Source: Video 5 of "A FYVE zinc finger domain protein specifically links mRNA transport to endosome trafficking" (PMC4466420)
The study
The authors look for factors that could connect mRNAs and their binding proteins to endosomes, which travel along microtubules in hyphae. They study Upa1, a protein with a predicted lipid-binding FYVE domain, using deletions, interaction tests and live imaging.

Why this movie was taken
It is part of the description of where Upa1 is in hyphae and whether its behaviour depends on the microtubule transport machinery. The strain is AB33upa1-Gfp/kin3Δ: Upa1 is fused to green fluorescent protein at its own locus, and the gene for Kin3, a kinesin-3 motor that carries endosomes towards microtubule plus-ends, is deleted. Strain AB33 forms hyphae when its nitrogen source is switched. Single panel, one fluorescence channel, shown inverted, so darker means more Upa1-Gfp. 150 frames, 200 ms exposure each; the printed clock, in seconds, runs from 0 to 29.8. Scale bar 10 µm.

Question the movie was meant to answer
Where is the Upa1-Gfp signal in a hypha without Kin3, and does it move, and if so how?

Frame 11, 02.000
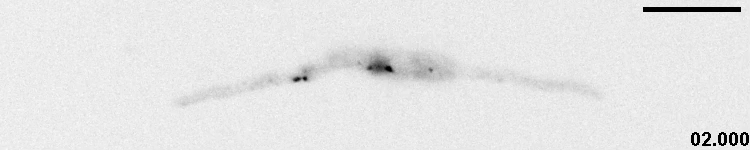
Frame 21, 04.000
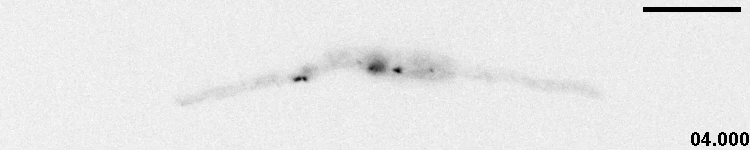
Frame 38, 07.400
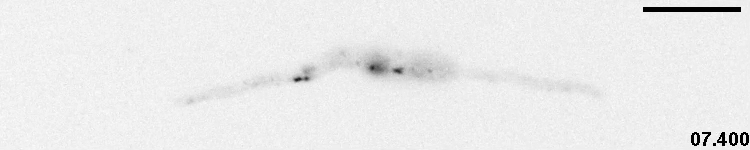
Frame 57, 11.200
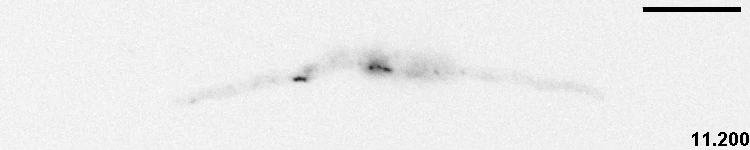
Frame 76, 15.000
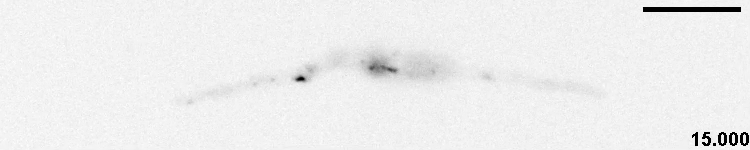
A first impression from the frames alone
Fast outward run of about 8 µm in a cell without Kin3. Seen: a faint Upa1-Gfp carrier leaves the paused focus, crosses the body and stops in the arm at about 13.4 s, moving at about 1.4-1.8 µm/s, which is close to wild-type endosome speed. Established: Kin3 is the kinesin-3 that carries endosomes towards plus-ends, and in other U. maydis hyphae microtubules have mixed polarity near the centre. Inference: dynein on microtubules with minus-ends pointing outward, or another kinesin, drives the run. Loss of Kin3 would then lower the number of runs rather than their speed or possible direction.

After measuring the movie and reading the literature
Endosome run without Kin3, already marked by authors
In one fungal cell lacking the motor Kin3, a faint endosome signal still runs about 8 µm outward from the cell centre, but the authors drew an arrow on this same run in their figure and suggested that another motor, dynein, drives it.

What cannot be settled comes first: this is one outward run in the paper's only kin3Δ movie, with no label for microtubule polarity and no block of dynein or other kinesins. The motor is untested.

U. maydis endosomes normally shuttle along the hypha, outward by kinesin-3 (Kin3) and back by dynein. In this kin3Δ cell most Upa1-Gfp lies in a central aggregate and a bright pair of spots, nearly still. One faint spot does run outward. A full-rate kymograph shows a continuous diagonal from about 1 µm beside the paused focus into the right arm: 7.9 µm in 6 s, mean 1.31 µm/s, with segments from 0.9 to 1.7. Shifted copies of the path give at most about a third of its signal. The cell did not drift: the bright pair stays put and the focus moves the other way.

Several results narrow the claim. At frames 46-48 the mover merges with a static spot and the two then part, so a swap is possible and only the last 5.4 µm surely belongs to one carrier. The run is slower than 93% of wild-type runs over 5 µm, so 'close to wild-type speed' is generous. My automatic tracker finds 7 runs in this movie but 3-7 in shuffled frames; its count is not evidence, though this run alone survives a strict threshold. By eye there are five runs in this arm, two outward and three inward, including two spots that part late and both return. The other arm shows none. Wild-type Video 1 shows many runs and the benomyl movie none beyond chance.

The likeliest cause is dynein on a track with its minus-end outward, since published arrays are anti-polar near the centre. Against this, the paper places minus-ends centrally, where an outward run would need another plus-end motor. That losing Kin3 lowers run number rather than speed is half supported: runs are far fewer, but speed cannot be judged from five.

The observation is in the paper. Figure 4D is the kymograph of this hypha; its arrow marks this diagonal as 'residual movement', and the video legend suggests dynein. Five other figures and supplements viewed add no kin3Δ imaging of Upa1-Gfp. What is left unsaid is that the run is outward, which fits dynein only if polarity is mixed, as published geometry allows. One opened paper reports endosome motility fully blocked after inactivating temperature-sensitive Kin3, so residual runs deserve counting over many cells. The older kin3Δ papers could not be opened and may already hold this. Low interest.

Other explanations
(a) Another plus-end kinesin, such as kinesin-1, directly or through other cargo: about 23%. FOR: outward fits central minus-ends. AGAINST: reviews name kinesin-3 as the anterograde endosome motor and give kinesin-1 the role of taking dynein to plus-ends. Untested. (b) Microtubule sliding or bending: about 8%. FOR: the static spot shifts 0.5-0.6 µm as the mover passes. AGAINST: the bright pair does not move and the focus moves the opposite way; bending would not plausibly give 8 µm. (c) Actin/myosin-5: about 3%. Myosin-5 poleward drift of peroxisomes is estimated at 0.00044 µm/s, though for other cargo. (d) Two carriers pieced together by a swap at frames 46-48: about 5%; not excluded, but 5.4 µm of outward run would remain. (e) Focus change, drift, noise or splice: under 1%.

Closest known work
PMC4466420 (source, opened): same movie, same run arrowed, dynein suggested; only direction, speed and the return runs are left unsaid. PMC5476193 (opened): unipolar microtubules at the poles, anti-polar near the centre, the geometry needed here; no kin3Δ run in the passages read. PMC4148197 (opened): anti-polar bundles, kinesin-3 hopping changes direction; no kin3Δ outward run in the passages read. PMC3879195 (opened): anti-parallel array with Kin3 moving endosomes both ways. PMC4895713 (opened): endosome motility 'fully blocked' 30 min after kinesin-3 inactivation, in contrast to the residual runs here. Schuster 2011b, Wedlich-Söldner 2002 and Baumann 2012 were not found by search; two guessed ids were not in the open collection, so kin3Δ residual motility may well be measured there.

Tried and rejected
Noise, by shifted-path null (rejected); splice (rejected); drift, by landmarks (rejected). Automatic run counting in the kin3Δ movie: dropped as evidence, because time-shuffled frames give nearly as many. Peak intensity to settle a swap with the static spot: inconclusive. Aperture sums to show fusion in the arm: inconclusive. Other arm: only slow wandering of about 1 µm. Speed comparison with wild type: underpowered.

